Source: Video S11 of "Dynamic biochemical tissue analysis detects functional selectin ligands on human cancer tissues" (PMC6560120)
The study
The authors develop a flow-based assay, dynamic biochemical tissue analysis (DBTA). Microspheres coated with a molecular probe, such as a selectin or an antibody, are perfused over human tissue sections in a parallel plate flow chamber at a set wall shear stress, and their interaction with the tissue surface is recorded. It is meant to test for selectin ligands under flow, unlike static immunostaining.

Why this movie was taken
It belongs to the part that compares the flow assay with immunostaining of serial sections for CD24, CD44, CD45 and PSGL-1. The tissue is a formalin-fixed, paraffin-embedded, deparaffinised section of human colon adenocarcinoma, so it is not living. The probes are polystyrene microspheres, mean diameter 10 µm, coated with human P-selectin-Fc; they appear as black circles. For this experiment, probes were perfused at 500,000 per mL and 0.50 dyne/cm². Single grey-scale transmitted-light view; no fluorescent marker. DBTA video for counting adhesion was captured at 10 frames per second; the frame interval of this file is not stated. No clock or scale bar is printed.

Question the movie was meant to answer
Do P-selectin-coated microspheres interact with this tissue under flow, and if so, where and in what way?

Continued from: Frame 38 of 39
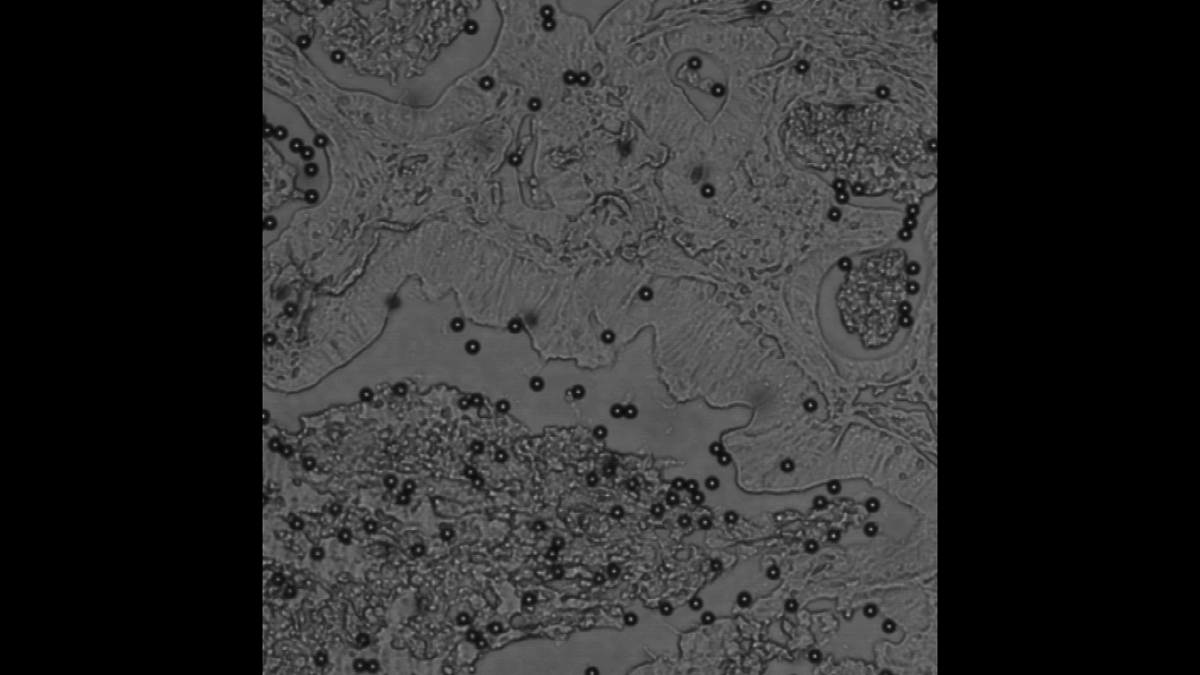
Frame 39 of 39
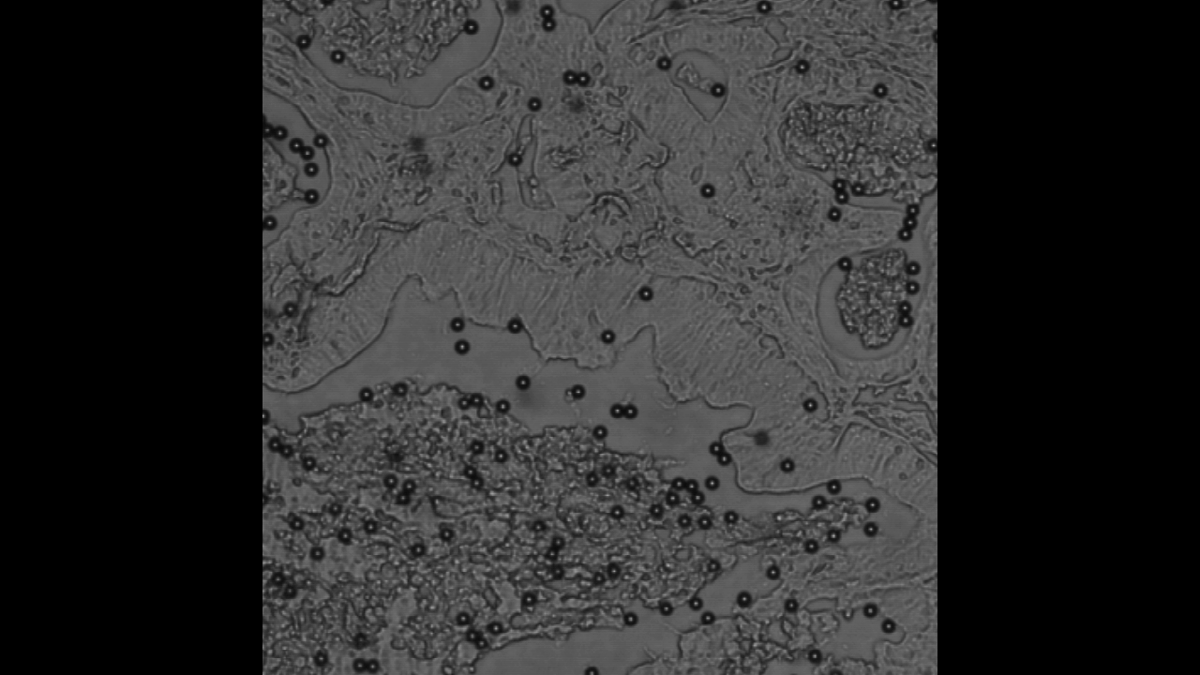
The fixed tissue ends much as it began: most P-selectin beads stay on luminal debris and gland edges, and the two probes caught during the recording, at the left-hand gland border and on the upper right gland's contents, are still in place. The probe released from the apical tip advances about 0.8 of a diameter, passing a held bead without touching it. The other bare-lumen bead moves about one. Both keep nearly the same pace as in the last interval, unlike the stop-and-go travel at the cell border, so steady drag close to the surface may explain most of it. The stromal probe leaves the enclosed space onto tissue at an unchanged 2.2 diameters, so it is not visibly tethered. The left-hand epithelial bead and another stromal bead barely creep.

Overall, the retention, the rare captures and the irregular creep are compatible with P-selectin bonds to tumour glycans. However, beads also stick over bare gaps, so without a control on this tissue the movie cannot establish specificity or name the ligand.

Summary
The tissue is fixed, so the only active process is contact between preserved tissue surfaces and P-selectin beads under flow. Across 39 frames (about 4 s if 10 per second), many beads stay put on luminal debris, apical borders, epithelium, stroma and some bare gaps. Free, in-focus beads cross at about one to four diameters per frame, and most encounters followed end in release (frames 4, 12, 18, 28, 37). Two end in capture. One probe crosses the stroma at a steady 1.4 diameters per frame, slows to 1.1 and stops at the left-hand gland border in frames 11–14. Another slows from about 1.5 to 0.2 along the upper right gland's contents in frames 24–28. Both are still held at frame 39. A bead loosened at the debris tip is also slowed again within a few frames (frames 5–10).

A third group, about two dozen beads, creeps by half a diameter or more over the movie, on epithelium, stroma, debris and lumen. The apical-tip probe follows the tumour-cell border, nearly stalls around frames 26–28, then accelerates over bare lumen by frame 37. The "bare-lumen" bead began against the epithelial border in frame 1, but stalled again in frames 11–17 after leaving it and sped up only later. Few, short-lived selectin bonds could explain such creep, as could friction.

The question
Partly. The beads interact with the tissue: many resist flow throughout, including several on the epithelial face and apical edge (frames 1–39), others creep far more slowly than free beads, and two free beads are caught. Retention is commonest on luminal contents and gland edges, with less on epithelium and stroma. The modes are firm retention, irregular rolling-like creep, occasional capture and, for most moving beads, passage without a visible lasting tether. Rolling is inferred, since bead rotation cannot be seen. Some beads over the lumen touch thin wisps of material, but others are held with nothing visible beneath, so some sticking may be non-specific. This movie has no control, so it cannot prove selectin recognition or identify a ligand. The same study's captions report far fewer adherent human IgG beads, and loss of P-selectin beads with EDTA, on a signet ring colon carcinoma, which is a different tissue.

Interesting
First, creep may be better evidence of selectin bonds than firm sticking. In the study's two control movies of a signet ring carcinoma (human IgG beads or EDTA), the beads that stuck did not creep over about 40 frames, whereas most held P-selectin beads on that tissue did. Here creepers are a minority and one crept over bare lumen. Confidence is moderate for the pattern, low for the cause here. Tracking many beads on this tissue with IgG beads, EDTA or a P-selectin-blocking antibody would test it.

Second, luminal contents hold the most beads. Shed mucin or cell debris may preserve sialylated, fucosylated ligands, or the rough material may trap beads; one long-held debris bead was blocked by two others and left once it had edged around them (frames 17–23). Confidence is high for the retention, low for ligand binding. Compare IgG beads and sialidase-treated sections, then stain the same area for mucin and sialyl-Lewis glycans.

Third, both captured beads came from the slowest free class (about 1.2 to 1.5 diameters per frame), while no followed in-focus bead moving faster than about 1.7 was caught. Fast beads probably travel a few micrometres above the tissue, beyond reach of its ligands, so counting all passing beads would understate how readily close ones bind. Confidence is moderate for the height effect, low for the capture rate, with only two captures. Filming from first bead arrival while stepping the shear, with bead height measured, would test it.

